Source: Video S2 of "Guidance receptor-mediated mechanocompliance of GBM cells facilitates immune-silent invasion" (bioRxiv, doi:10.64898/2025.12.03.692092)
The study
The authors use CRISPR/Cas9 to delete the guidance receptors Plexin-D1 and Plexin-B2 in patient-derived human glioma stem cells (GSCs), and study cell shape, migration in confined spaces, and the interaction of tumour cells with myeloid cells.

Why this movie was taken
It is a zoomed-in view from the confined migration assay, showing SD3 GSCs with PLXND1 knocked out (PD1 KO); no control panel is included. Cells are seeded in an entry port and enter laminin-coated PDMS microchannels (10 µm high, 12 µm wide, with periodic constrictions, 3 µm in this assay) without added chemoattractant. The frames show two horizontal channels, one above the other, opening from a wider area at the left. Red is SPY-actin (actin); blue is probably NucSpot (nuclei), as in the companion movie, though channel walls also appear blue-purple. The companion movie also used MemGlow (membrane, green), which is not evident here. The methods give confocal imaging every 5 min for up to 17 h; no clock or scale bar is visible.

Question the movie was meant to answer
How do cells lacking Plexin-D1 behave in the channels, in their shape, their movement and their relation to neighbouring cells?

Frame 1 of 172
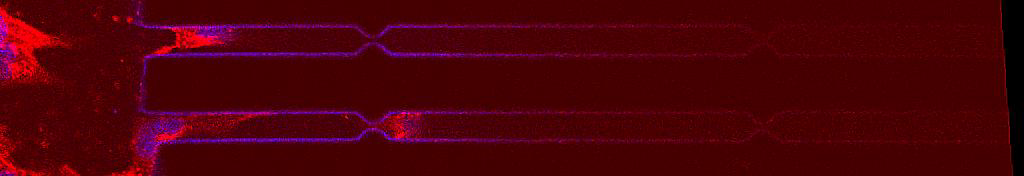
Glioma stem cells migrate by pushing actin-rich protrusions forward, gripping laminin through integrins, and using actomyosin contraction to bring up the rear. In a tight pore the nucleus, the largest and stiffest organelle, usually limits passage. Plexin-D1 is a semaphorin receptor; in other cells, plexins act through a GAP domain on Ras-family GTPases such as Rap1 to weaken integrin adhesion and reshape actin, and Plexin-D1 can also sense mechanical force. The channels test how cells without it shape themselves, cross 3 µm gaps and keep contact or separate from neighbours. With no added attractant, direction must come from confinement, crowding or the cells' own polarity.

Invasion has already begun. In the port, cells are spread and send SPY-actin-rich, pointed protrusions toward the channels. One cell sits just inside the upper channel, with a tapered actin process toward the entrance and probable nuclear signal on its channel side. At the lower mouth, another cell extends a thin process along the wall. Beyond the first constriction lies an actin-rich mass with some probable nuclear signal, perhaps a cell that has already crossed; one still cannot tell whether it is connected to the cell behind. The channels farther on are empty.

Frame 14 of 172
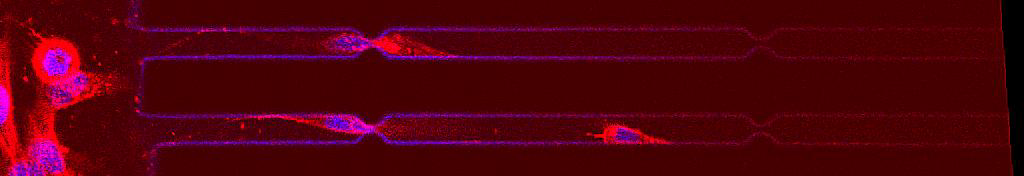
Three cells advance singly, and both followers are now held up by their nuclei. Each moved quickly along the open channel, then slowed with its nucleus at the first constriction. The upper cell has already pushed an actin-rich front through and spread it beyond the pore, while its nucleus waits behind; the lower nucleus tapers into the gap. Probably the front grips laminin and actomyosin pulls or squeezes the nucleus forward. Long, thin tails lag along the walls, suggesting slow rear release.

The lower leader is a separate cell, settling the earlier doubt: it has left its follower behind, covering roughly 90 µm, in about 65 minutes if frames are 5 minutes apart. It changed from a blunt plug with actin largely behind its nucleus to a compact body, then extended a pointed front along one wall.

In the port, one cell retracted its protrusion and rounded up inside a thick actin cortex, perhaps entering mitosis, still touching its neighbour. Without a control, none of this can be assigned to Plexin-D1 loss.

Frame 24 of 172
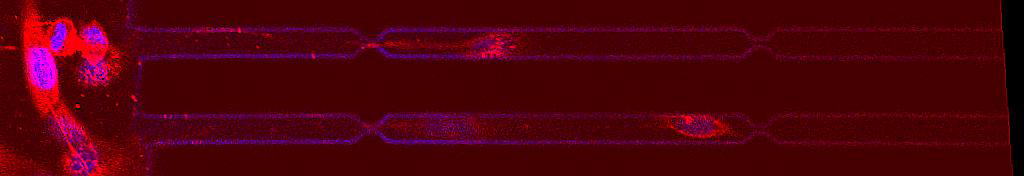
Both followers have now cleared the nuclear bottleneck. At 5 minutes per frame, the upper nucleus waits at the gap for about 45 minutes (from frame 9) and the lower for about 30 (from frame 12), although each cell needed only about 35–50 minutes to reach the pore. Each nucleus then pinches into an hourglass, as expected if it is squeezed while the front grips beyond, and is fully through by frame 19, so the final push takes only about 10 minutes. The delay is therefore mostly waiting, perhaps until enough grip or contractile force has built up.

The rear then limits the upper cell: its body runs ahead while a thin actin tail stays caught in the pore, probably still adherent. The lower follower reels its tail through and spreads beyond the gap, its dim signal perhaps meaning it lies out of the focal plane. The leader rounds up, elongates again, then stalls just before the second constriction, its nucleus still outside. The cells remain unconnected.

In the port, the rounded cell was indeed in mitosis: its chromatin compacts into a bar, separates into two masses, and by frame 24 the daughters are pinching apart, still joined by actin. An elongated neighbour has slid into contact with them, so division and crowding may keep supplying the entrance.

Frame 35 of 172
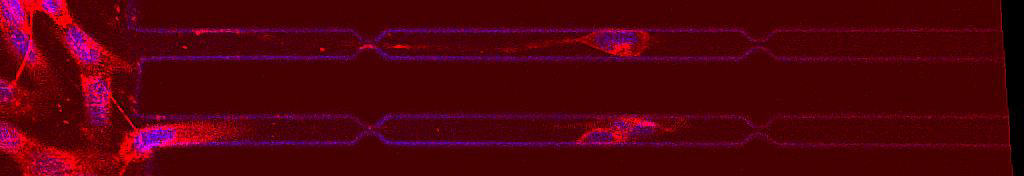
Two cells in the lower channel now slide past each other. The leader does not attempt the second constriction: its nucleus backs away at about 0.7 µm/min (at 5 minutes per frame) while a thin actin process stays pointed at the gap, so its body has reversed before its front lets go, and before any contact. Probably rear contraction or grip outweighed traction from the narrow front. The follower keeps advancing at about 1 µm/min, and the two meet at about frames 31–32. At frame 33 their nuclei lie side by side across the channel, each against its own wall; by frame 35 the former leader lies on the entrance side and the follower ahead. In neural crest cells on narrow lines, such walking past counts as a failure of contact inhibition [PMC3773336]. Touching proves no adhesion.

The upper cell advances steadily, also about 1 µm/min, its tail thinning while actin remnants stay in the pore, consistent with slow rear release.

In the port, one daughter stays beside the large-nucleus cell; the other and the neighbour that touched the dividing cell re-spread and line up one behind the other. A cell from the port enters the lower channel behind a broad actin front, trailing a straight actin strand, probably under tension, toward the nearer of them.

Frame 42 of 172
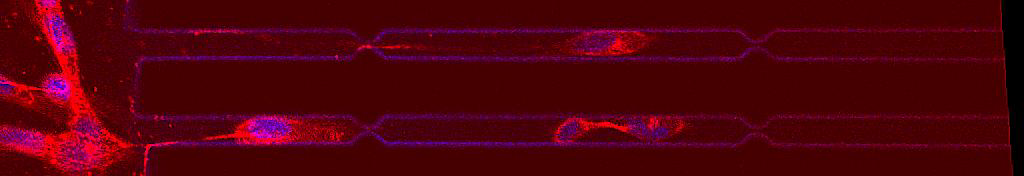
Having swapped places, the two cells in the lower channel now draw apart. Their nuclei move from about 15 to 35 µm apart, the former leader backing toward the entrance along one wall while the follower edges ahead, with a thin actin strand stretching between them. Each continues in the direction it had before they met, and the retreat slows from about 0.7 to 0.3 µm/min (at 5 minutes per frame) instead of quickening, so contact inhibition of locomotion is not needed to explain their separation. The strand suggests a lingering adhesion under tension; a cytoplasmic link cannot be excluded.

The newcomer speeds up as its rear lets go. Its strand toward the port cell is lost by about frame 40, its broad rear frays into fibres and narrows to one tail, and it nears the first constriction at roughly 1.3 µm/min overall.

The upper cell does the opposite: its long tail fades, yet it stops from about frame 36 and slips back about 5 µm, so rear drag alone was not limiting it.

In the port, a cell held by two straight actin cables becomes compact and ends against its elongated neighbour, probably drawn in by tension, as cells gather at the lower mouth.

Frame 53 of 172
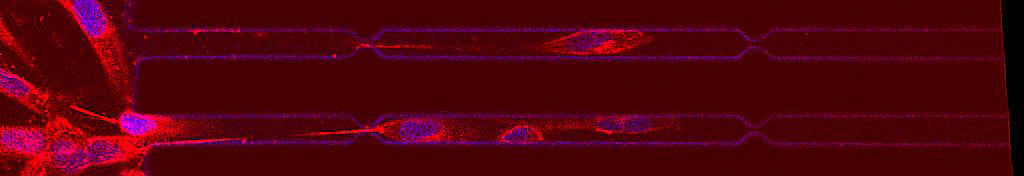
The newcomer shows how brief the nuclear bottleneck can be. It threads an actin-rich front through the first constriction, then its nucleus rounds up at the gap inside a thick actin cortex and barely moves for about 15 minutes (at 5 minutes per frame), against 30–45 minutes for the first two followers. Only after the front spreads beyond does the nucleus slip through, moving about 20 µm in 10 minutes. This fits anchored traction plus rear contraction, although anchorage itself is not visible. Its taut tail follows, leaving actin on the wall.

The pair that swapped places breaks apart: the strand thins, is lost from the retreating former leader by about frame 49, then disappears. The link was transient. That cell keeps backing toward the newcomer at about 0.35 µm/min while the cell now in front barely moves, so the retreat, which began before contact, also outlasts it.

The upper cell stays stalled without any neighbour in contact, so crowding is not needed to stop a cell.

In the port, the elongated cell's process narrows to fibres and pulls away, while the compact cell re-spreads and enters the lower channel, still trailing a straight actin strand.

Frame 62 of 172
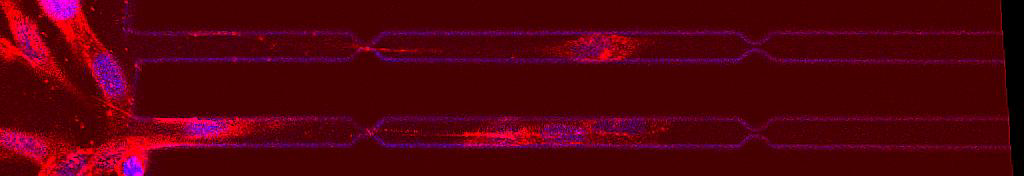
The newcomer now overtakes the retreating former leader. Its tail coming free of the first constriction, it advances at about 1.4 µm/min (at 5 minutes per frame) and reaches that cell by about frame 55, which nearly stops backing up. Their nuclei overlap at frames 57–59, probably one above the other in the 10 µm-high channel. The newcomer's larger nucleus emerges on the far side by frame 61, its path continuing with little loss of speed, while the smaller nucleus in bright actin stays behind. So it passed its neighbour rather than pushing it. Long actin fibres trail where they crossed.

A thin actin process reaches the cell in front again from frame 55, so the earlier separation was not lasting. The three cells form a chain, but shared adhesion is unproven. The front cell still barely moves, and neither does the isolated upper cell.

The next entrant advances more slowly, about 0.6 µm/min, as its rear strand shortens and blends into broad actin at the mouth. In the port, an elongated cell slides past the open upper entrance toward the occupied lower one, so free space alone does not direct entry.

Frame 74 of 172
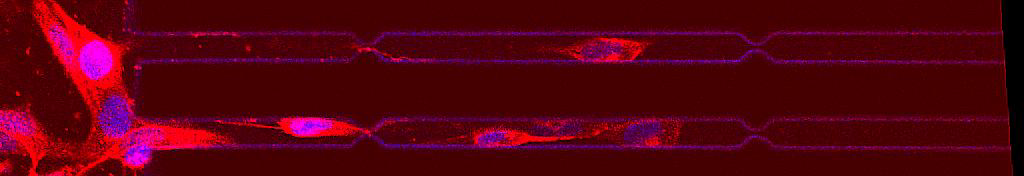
The newcomer goes on to overtake a second cell. Its brighter nucleus advances beside the dimmer one lying along the other wall, overlaps it at about frames 64–66, then emerges ahead while the dimmer one falls back by nearly 30 µm. Judging by brightness and wall position, the dim nucleus belongs to the first follower, which had held the front since it slipped past the original leader. The cell now in front forms a blunt, transverse actin edge but stops short of the second constriction. The rearmost cell, the original leader, backs up slightly, yet sends a long actin process forward past the dim nucleus, so protrusion alone does not produce advance. Passing, rather than pushing, again spreads the packed cells apart.

The next entrant reaches the first constriction at about 0.7 µm/min, if frames are 5 minutes apart. Its rear splits into thin fibres, frees itself from actin at the mouth by frame 74, and the body compacts as its tip enters the gap.

The upper cell remains stalled; its actin remnant in the pore bends, suggesting lost tension. Port cells crowd together, but none enters that channel.

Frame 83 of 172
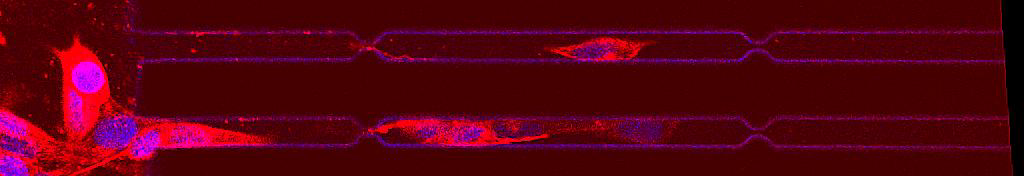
The new arrival passes the pore with a shorter nuclear delay. It spreads an actin-rich front beyond the gap by frame 77, its nucleus slows at the gap for about 10–15 minutes (at 5 minutes per frame), pinches into an hourglass in the pore at frame 79, and is through by frame 80. That resembles the newcomer before it but is much shorter than the 30–45 minutes of the first two followers. The nuclear barrier therefore varies between passages, perhaps with nuclear stiffness or contractile force.

The rearmost resident backs up toward it at roughly 0.2–0.3 µm/min, its long forward process receding too, so its whole body retreats. By frame 83 they overlap, with the dim-nucleus cell drawn back beside them. The front cell stays put as its blunt actin edge fades, suggesting protrusion has subsided. The isolated upper cell only lengthens.

At the mouth, another cell pushes a tapered process inward, its nucleus following more slowly. In the port, one elongated cell pulls in its long process while its spindle-shaped nucleus slides past a round one toward the occupied entrance; the boundary between these cells cannot be resolved.

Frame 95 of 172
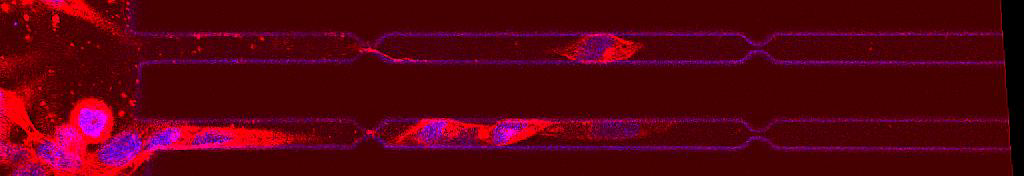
Contact beyond the first constriction again ends in a change of places. The latest arrival's tail comes free of the pore by about frame 87, just as it overlaps the resident. Two bright nuclei then part to roughly 30 µm, one easing back toward the pore behind a tapered actin edge while the other barely moves after frame 91. The dim nucleus, which lay farther in than both before they met, now lies between them, so one of the brighter cells has overtaken it. Whether the bright pair also swapped or bounced is hidden by overlap; the resident was already backing toward the pore, so contact inhibition is not required. Actin still bridges them. The front cell also drifts back, about 14 µm in an hour at 5 minutes per frame.

The entrant lengthens its front toward the pore while its nucleus lags; another nucleus follows through the mouth. The isolated upper cell remains stalled.

In the port, the round-nucleus cell retracts its pointed edges and rounds up. Its chromatin indents, then forms a ring with a clear centre, probably a prometaphase chromosome rosette, so a second division appears to be starting, though no separation is visible.

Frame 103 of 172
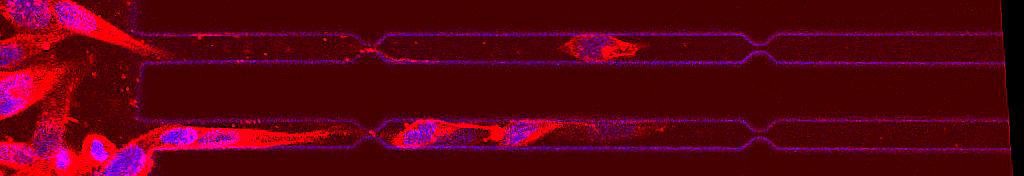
The second division in the port is confirmed. The rounded cell's chromatin ring fills in by about frame 98, and the compact mass persists to frame 100. By frame 102 two bright chromatin masses sit in separate rounded actin cortices, roughly 15 µm apart, so segregation and most of cleavage took about 10 minutes at 5 minutes per frame. Again the daughters arise beside the lower entrance, adding to the crowd.

A neighbour loses its anchor there: its straight actin process thins and breaks by frame 100, and the cell pulls back into a smooth taper, as expected when contraction overcomes a last adhesion.

Another port cell now pushes a pointed actin front into the upper channel, so that entrance is not refused. The lower entrant's tip nears the pore while its nucleus barely moves.

Beyond the pore, the dim nucleus stays between the two brighter ones, so four cells share this segment; actin still links the brighter cells. None advances by more than a few micrometres, and the isolated upper cell changes shape without moving, so it remains active though stalled.

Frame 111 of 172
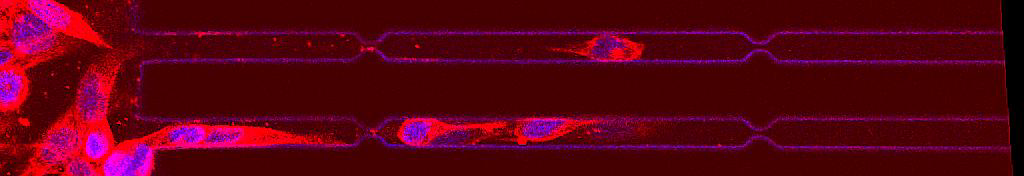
Contacts loosen both in the port and beyond the first constriction. The two brighter cells past the pore part further: their actin bridge thins and appears to break by frame 110, and the cell farther in moves ahead about 10 µm behind a tapered front. Its partner stays put and grows rounder, so again only one of a pair moves.

The cell testing the upper entrance pushes its actin-rich tip farther in until about frame 106, then withdraws it roughly 35 µm in 20 minutes, if frames are 5 minutes apart. A dim-nucleus cell climbs from the crowd and reaches that area as the tip retreats. This could be contact-induced retraction, but spontaneous collapse or poor grip is also possible.

Another port cell pulls in its processes and rounds up with ring-like chromatin, probably a third mitosis. The earlier daughters stay adjacent and shift toward the lower mouth.

The lower entrant's front wavers short of the pore without net advance. The isolated upper cell gains a thin rear tail and a blunt front, but shifts only about 4 µm, so polarity has not yet produced sustained migration.

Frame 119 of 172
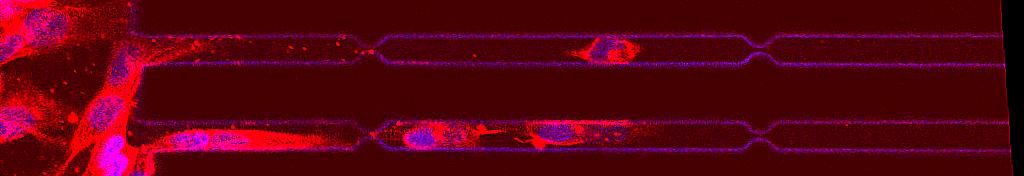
The crowd at the lower mouth now spills toward the free channel. Two port cells move in tandem along the wall between the entrances, their nuclei shifting roughly 15–20 µm (about 0.4–0.5 µm/min if frames are 5 minutes apart). From about frame 116 the first fans actin around the corner into the upper channel, its nucleus still at the mouth. Crowding may redirect them, but contact guidance along the wall could also do so. The earlier tester keeps retracting with a widening gap between them, so continued contact is not needed.

Beyond the pore, a thin, knotted actin thread joins the separated cells at frames 114–116, so the link had not been lost for good; by frame 119 it is fragmenting again. The pore-side cell re-spreads, while its partner edges ahead only about 6 µm. The lower entrant's tip still wavers at the gap.

The isolated upper cell shortens its tail without advancing. The presumed mitotic cell leaves view undivided, so its outcome is unknown.

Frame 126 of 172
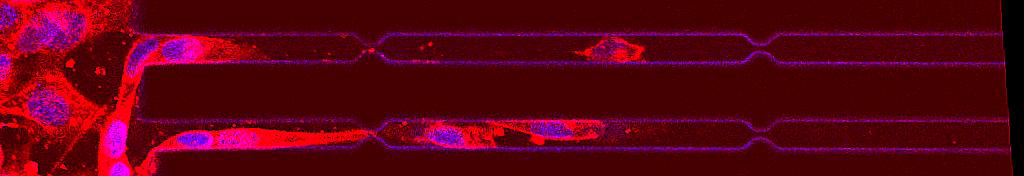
The queue along the port wall now turns into entry, and the second cell cuts in front of the first. The first nucleus bends around the corner at about frame 121 and hugs the far wall; the second, brighter nucleus slips past it along the inner corner at frames 124–125 and by frame 126 leads behind a fanned actin front. Cells therefore overtake at the mouth as well as inside a channel. The pair advances about 0.8–0.9 µm/min at 5 minutes per frame, roughly twice its pace along the wall. The cell now behind draws out a long, thin tail toward the bright-nucleus cell in the port, which also shifts up the wall, so crowding, wall guidance and traction between neighbours could all contribute.

In the lower channel the entrant's front sharpens and extends about 20 µm into the pore while its nucleus scarcely moves; protrusion again leads nuclear transport.

Beyond it, the pore-side cell advances about 11 µm, drawing level with the dim-nucleus cell, and actin links it to its partner again by about frame 125. The partner's front recedes while its nucleus stays put, so this renewed contact has not yet driven it away. The isolated upper cell remains stalled.

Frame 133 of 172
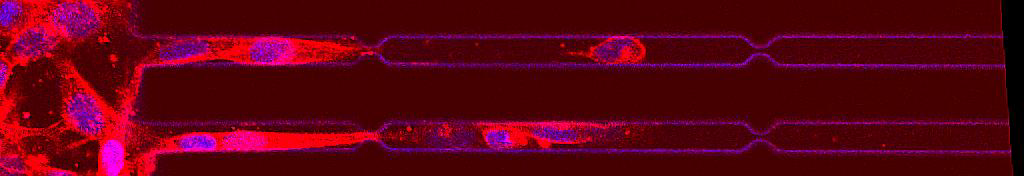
The tandem entry in the upper channel now comes apart as the front cell outruns its follower. Its nucleus covers about 37 µm, roughly 1 µm/min at 5 minutes per frame, while the follower's makes less than half that. The leader's actin front tapers into the first constriction by frame 133. The follower's tail thins at the corner and the bright-nucleus cell slips back along the wall, so sustained towing is not supported.

Beyond the lower pore, the pore-side cell overtakes the dim nucleus that had lain just ahead of it: the two overlap at about frames 125–127, then the dim one is left behind as the bright one moves on at about 0.6 µm/min and closes on its partner. The partner barely moves, so contact does not reliably repel. The entrant holds its long process in the pore while its nucleus stays far behind.

A port cell shifts about 16 µm toward the wall the tandem pair vacated, its rear fraying into taut actin fibres still linked to neighbours. The isolated upper cell forms a rounded actin front and thin tail, yet scarcely advances: polarity still without effective traction.

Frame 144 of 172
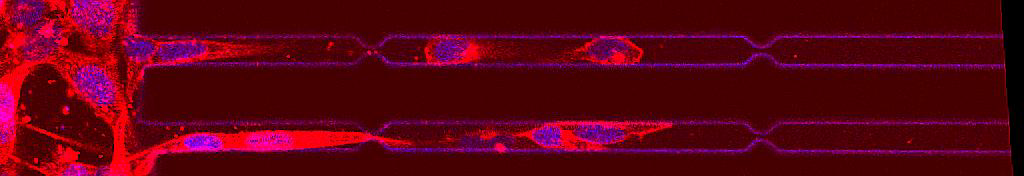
The upper leader breaks away from its follower as it crosses the first constriction. Its actin front spreads beyond the pore by frame 137, and its nucleus then slows at the gap. Between frames 139 and 140 the nucleus pinches into an hourglass while the actin joining the two cells disappears. The follower recoils about 6 µm, so the link was probably under tension. The leader's nucleus doubles its speed to about 2 µm/min (at 5 minutes per frame) through frame 142. Loss of rear drag may have helped, although nuclear release itself could explain the surge. Another nucleus enters behind the follower, so refilling continues, while the isolated upper cell remains stalled.

Beyond the lower pore, the touching pair advances together by about 20 µm, the front cell regrowing a pointed protrusion along the wall; contact is now followed by forward movement rather than dispersal. As they advance they come over a second dim nucleus that had lain ahead of them, hiding it by about frame 142, while the dim nucleus already passed trails behind. The lower entrant's process lengthens past the pore, but the rear of its two nuclei barely moves while the one ahead creeps about 10 µm.

In the port, one cell's fibres detach from its neighbours as it shifts farther toward the wall.

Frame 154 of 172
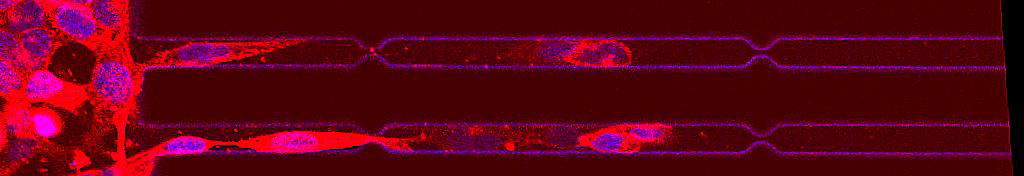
The isolated upper cell finally has a neighbour, yet contact does not restart it. The cell freed from the pore runs up at about 2.4 µm/min (at 5 minutes per frame), while the stalled cell tapers toward it just before they touch near frame 147. The runner slows sharply, and by frame 151 they overlap without separating or passing; the stalled cell even shortens slightly from its front. Contact here seems to arrest movement, not provoke escape.

In the lower channel, the leading pair overtakes the cell that had been ahead of it: from about frame 146 its dim nucleus reappears between and then, by frame 152, behind the two bright ones, against the opposite wall. The pair then compacts, its front edge holding short of the second constriction while the rear nucleus advances about 24 µm toward its partner's. Behind the first pore, the two entrant cells pull apart, their nuclei moving from about 30 to 45 µm as the actin between them thins to a thread, probably under tension.

The nucleus at the upper mouth has withdrawn along the port wall, so the earlier refilling did not last. In the port, a bright-nucleus cell spreads a broad actin sheet toward the wall cell. A rounded cell with compact, bright chromatin appears below by frame 154, perhaps in mitosis or dying.

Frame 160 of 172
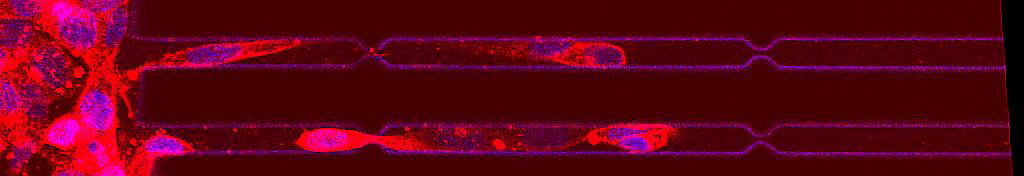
The two lower entrants finally part by snapping the strand between them, which suggests it was under tension. Their nuclei edge from about 47 to 60 µm apart while the actin thread persists, then it disappears between frames 159 and 160. The front cell's trailing actin pulls about 15 µm into a blunt rear as its nucleus nears the pore, while the rear cell recoils toward the mouth. Losing this tether may ease nuclear entry, but the nucleus has not yet crossed.

Ahead, the rear nucleus of the leading pair slides about 11 µm along one wall, under its partner's at frame 158 and slightly past it by frame 160, so these two also appear to be changing places, though neither cell enters the second constriction. The overtaken dim nucleus drops farther behind. The upper pair stays stalled in contact.

In the port, the bright-nucleus and wall cells shift about 10–20 µm toward the occupied lower mouth. The compact chromatin elongates and fades beside smaller, unequal masses; no clear daughter pair appears, so fragmentation in a dying cell now seems likelier than division, though overlap leaves this open.

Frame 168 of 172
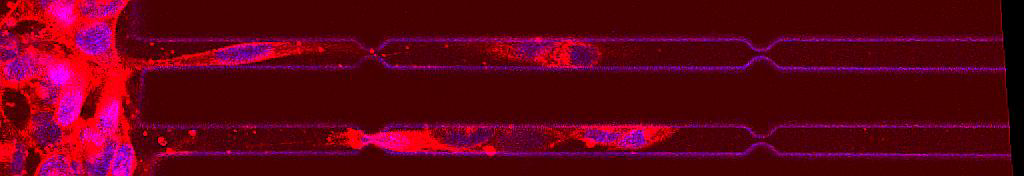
The cell in the lower pore now squeezes its nucleus through by hauling in its rear, while the cell it was tethered to leaves the channel. The rear rounds into an actin-rich bulb that holds the nucleus at about frame 161; the nucleus forms an hourglass in the gap at frames 163–167 and is essentially through by frame 168, some 25–30 minutes after reaching it at 5 minutes per frame. Its front gains much less ground against the dim-nucleus cell ahead, suggesting that actomyosin contraction behind contributes to the push. A small nub with fibres stays caught behind the gap.

The other cell backs about 18 µm into the port. That steady retreat outlasts elastic recoil, so it has probably reversed its polarity.

The upper pair also gives ground, both nuclei slipping back roughly 7–10 µm as the blunt actin front fades. Their follower advances about 10 µm, its tail still held at the corner. In the lower leading pair the exchange is complete, the nucleus that had trailed now lying ahead; it regrows a pointed front but does not enter the second constriction.

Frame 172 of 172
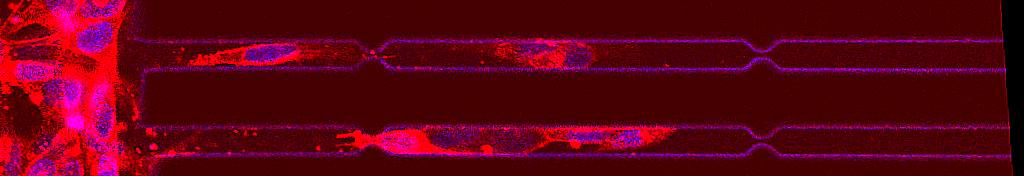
Rear release now sets the upper follower's pace. Its tail lets go of the port by frame 169 but stays anchored at the entrance corner until frame 171. It then springs in by roughly 15 µm as the nucleus speeds up from about 0.4–0.5 to 0.7 µm/min (at 5 minutes per frame), consistent with losing an adhesive drag, though one step is thin evidence. The pair ahead holds still.

The cell in the lower pore stops gaining ground: its nucleus, now wholly past the gap, creeps only about 3 µm, while its rear nub stays caught and splits into prongs, so some adhesion outlasts the main squeeze. The two dim nuclei just ahead belong to the cells that were overtaken earlier, and they fill its path. The leading pair spreads actin back over the nearer of these neighbours while its front stays short of the second constriction.

In the port, a gap between cells closes and a nucleus near the lower mouth slides up the wall by about 15 µm, perhaps the cell that backed out.

The movie ends with no cell past the second constriction in these two channels; without a control here, Plexin-D1's role remains open.

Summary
Glioma stem cells invade these channels by pushing an actin-rich front ahead, probably gripping laminin, and contracting the rear while the nucleus squeezes through behind. At 5 minutes per frame (about 14 h in all; the companion movie's clock would make it about 18 h, lowering every rate by about a fifth), one cell lay beyond the first constriction at the start, and two followers' nuclei had crossed by about 1.5 h (frame 19). Later nuclei crossed at roughly 4.2 h (frame 51), 6.6 h (80), 11.6 h (140) and 14 h (168). Beyond the first pore of the lower channel, cells repeatedly slid past one another and were linked by actin threads that broke and sometimes re-formed. The upper cell stopped at about 3 h (frame 36), slipped back about 10 µm and stayed there, alone until about 12 h. In the port, two divisions were clear (near frames 24 and 102), and crowding grew at the entrances. One entrant backed out after frame 160. No cell passed the second constriction.

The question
The movie answers partly: it describes the knockout cells but has no control. They are elongated and polarised, with pointed or fanned fronts and long, slowly released tails, and their nuclei become hourglass-shaped in pores (frames 18, 50, 79, 140, 163–167). They cross 3 µm gaps, moving at about 0.5–2.4 µm/min between stalls and reversals. Neighbours seldom stop or repel them: cells walk past each other in the channel (frames 33, 58, 65, 83–91, 126, 142–152, 158–162) and at the mouth (124). Contact also precedes joint advance (144) or arrest (154). In the companion movie, from which these two channels are taken, control cells pass the second constriction in several channels but knockout cells in only one or two. That fits reduced migration, although the control port was far more crowded, which could itself drive entry.

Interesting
1. Cells overtake one another in a 12 µm-wide channel, often along opposite walls or one above the other. The first pair kept their directions through contact, and the retreat began before it, so this is walking past, an alternative to contact inhibition in neural crest cells on lines [PMC3773336]. Most passings are clear; whether Plexin-D1 loss causes them is unknown. Test by scoring collisions in control, knockout and rescued cells with mixed nuclear labels.

2. Threads between cells appear to carry tension. Their loss coincides with follower recoil and a faster nucleus ahead (139–140), and with recoil on both sides (159–160). Tension is likely; what the threads are is unknown. Test by laser cutting, with membrane and cadherin labels and dye transfer.

3. The first pore delays nuclei by very different times, and the second stops all these cells. Nuclei waited about 45 and 30 minutes (frames 9–18), 15 (46–49), 10–15 (77–79) and 25–30 (162–168). The upper cell remodelled its actin for about 9 h without advancing. The variation is real but from few cells; nuclear stiffness, contractility or traction could set it. Test by lamin A/C manipulation, myosin II inhibition, traction sensors and control cells.

